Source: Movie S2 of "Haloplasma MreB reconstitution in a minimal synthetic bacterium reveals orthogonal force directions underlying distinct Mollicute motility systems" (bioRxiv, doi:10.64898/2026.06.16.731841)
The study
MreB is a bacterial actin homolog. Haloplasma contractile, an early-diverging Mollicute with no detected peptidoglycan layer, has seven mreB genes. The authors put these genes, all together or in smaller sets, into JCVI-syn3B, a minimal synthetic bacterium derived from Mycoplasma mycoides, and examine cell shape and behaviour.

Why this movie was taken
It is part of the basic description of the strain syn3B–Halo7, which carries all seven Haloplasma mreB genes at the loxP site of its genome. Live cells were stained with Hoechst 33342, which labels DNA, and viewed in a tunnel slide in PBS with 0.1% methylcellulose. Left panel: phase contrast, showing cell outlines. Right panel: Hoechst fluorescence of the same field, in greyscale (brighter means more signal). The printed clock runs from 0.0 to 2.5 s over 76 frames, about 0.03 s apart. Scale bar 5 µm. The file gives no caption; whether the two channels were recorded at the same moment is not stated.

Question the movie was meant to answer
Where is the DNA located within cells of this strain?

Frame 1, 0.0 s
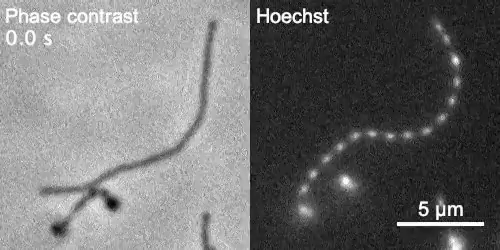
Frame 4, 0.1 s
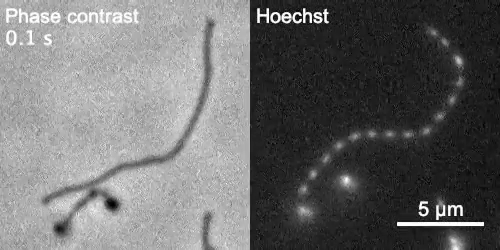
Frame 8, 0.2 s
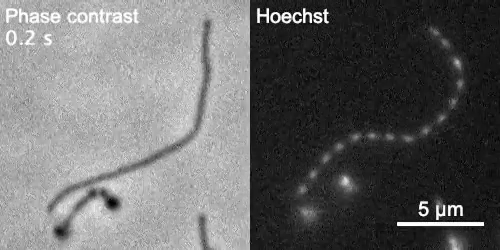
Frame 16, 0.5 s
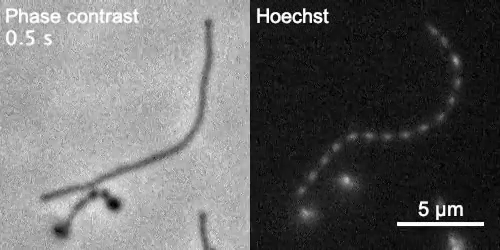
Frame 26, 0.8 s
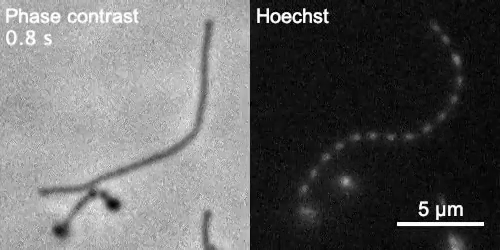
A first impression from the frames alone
Main bend repeatedly forms about 6 µm from the upper tip and shifts toward the lower tip. Frames show several shifts in the same direction (about 0–0.1, 0.5–0.7, 1.3–1.7 and 2.3–2.5 s) and one reversed near 1.9 s. The longest covers about 2.2 µm in 0.2 s. Thermal bending of a uniform rod has no preferred direction. Inference: a moving zone of MreB-driven curvature is plausible. The cells are in PBS, which normally has no carbon source, so active bending would have to use residual ATP. The shift direction may reveal polarity in a cell with similar-looking ends.

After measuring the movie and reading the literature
A bend repeatedly travels along one bacterial filament
In one long minimal-bacterium filament carrying Haloplasma actin-like genes, a bend slid toward the same tip in six of eight runs during 2.5 seconds; the authors already describe such moving bends, and neither a fixed cell direction nor the cause was tested here.

The decisive tests could not be run: there is no energy-depleted, fixed or mutant filament to measure and no longer recording of this cell. What follows is one cell for 2.5 s.

Syn3B–Halo7 cells are long flexible filaments. This one was filmed to locate its DNA, but the phase panel also records movement. I traced it in every frame (length steady at 16.3–16.7 µm) and mapped curvature. The observation holds: the sharpest bend slides from about 6 to 8.4–9.0 µm from the upper tip and jumps back. Six of eight runs go toward the lower tip, at 5.8–9.0 µm/s; two go back. Three of the six start already displaced.

Is it more than thermal wobble? Net travel toward the lower tip exceeds time-reversible surrogates at four smoothing scales (p ≤ 0.01), and a neighbouring cell is still. Against this, six of eight is not significant alone (p = 0.29), lag asymmetry gives p = 0.04–0.09 with nothing in the first half, and shape-mode circulation is null. The same cell's Hoechst panel shows no directional signal. The run detector was written after the kymograph was seen. I judge active travel likely, not proven.

The behaviour is known. The authors call it 'curve displacement', count it in 81.6% of 87 cells and plot its speed. My by-eye slopes fall at the low end of their range; some detector runs are slower and most are shorter than their mean path. Four followed bends in movie S1, same strain, run at 5.9–9.5 µm/s; one non-motile B1–C2 filament in S6 shows none. MreB as the driver is inference: their ATPase-site mutants, which lose motility, belong to the B1–A1 strain.

The claim that direction reveals cell polarity is untested and weak. Reversals occur in all three filaments examined. In S1, two of four followed bends go each way, although its asymmetry statistic leans to the capped end (-0.35, p <0.002), mostly from frames 26–75. In the S5 five-gene filament three of four runs go to the free end. A small cell crosses the present filament near 12–14 µm and could set the direction.

The nearest paper is the source itself; next, Spiroplasma MreBs in mycoplasma give irregularly initiated kinks at about 11 µm/s, and native Spiroplasma is polar. What remains unreported, in the passages and figures I saw (Figs. 2, 4, 6), is only the run count in this cell. Longer recordings of isolated filaments, scored blind for direction, would settle it.

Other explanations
1. Thermal bending of a passive curved rod (about 15%). For: weak lag asymmetry, null circulation, null first half, 6:2 sign test p = 0.29, thin medium (0.1% methylcellulose). Against: net travel p ≤ 0.01 and total coherent travel p ≤ 0.01; quiet B1–C2 filament (n = 1, other medium and thickness).
2. Boundary effect of the crossing small cell (not exclusive; about 40% as what sets the direction). For: fixed kinks at about 11.5 and 14 µm. Against: alone it gives no sustained irreversible travel. Untested.
3. Fixed polarity of the MreB ribbon (about 10%). For: 6:2 here and 3:1 in S5; S1 asymmetry leans one way (-0.35, p <0.002, mostly from frames 26–75). Against: reversals in 3 of 3 filaments; S1 followed runs 2:2. Untested.
4. Flow, drift or tracing error (<3%). Against: stationary neighbour, stable length, good overlays.

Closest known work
Nearest: the source preprint, 10.64898/2026.06.16.731841 (opened). Same strain, same bend displacement, overlapping speeds. Left as new: only the within-cell run count (6 of 8 in 1 cell), which is not a significant count by itself.
PMC9663586 (passages read): Spiroplasma MreBs plus fibril in Mycoplasma capricolum; irregularly initiated helicity kinks at 10.8 ± 2 µm/s, and bending of non-helical filaments. Similar speed, different proteins and shape change.
PMC9710875 (passages read): Spiroplasma proteins in syn3B; discontinuous helicity switching and no polar dumbbell. Not bending.
PMC5289999 (passages read): native S. eriocheiris is polar, 30 of 35 cells swam tip-first, with reversals. Directional bias, but in a polar helical cell.
PMC8432965 and PMC13310577: abstracts only.

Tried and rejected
- Drift and flow: rejected. Repeated frames: none.
- Shape-space circulation: not significant, p 0.25.
- Hoechst panel: no directional signal, p 0.66; weak control because of bead-like labelling.
- C2-only filament in S6: unusable, passing cells captured the trace.
- S1 after frame 196, and S5 frames 73–83 and after 150: tracing failed, not used.
- S5 asymmetry (-0.65) is affected by end tracking; runs were read from the kymograph and frames instead.
- My first draft called the S1 directions 'about equal'. The four followed runs are 2:2, but they were chosen by eye and the asymmetry statistic is not zero, so this is withdrawn.

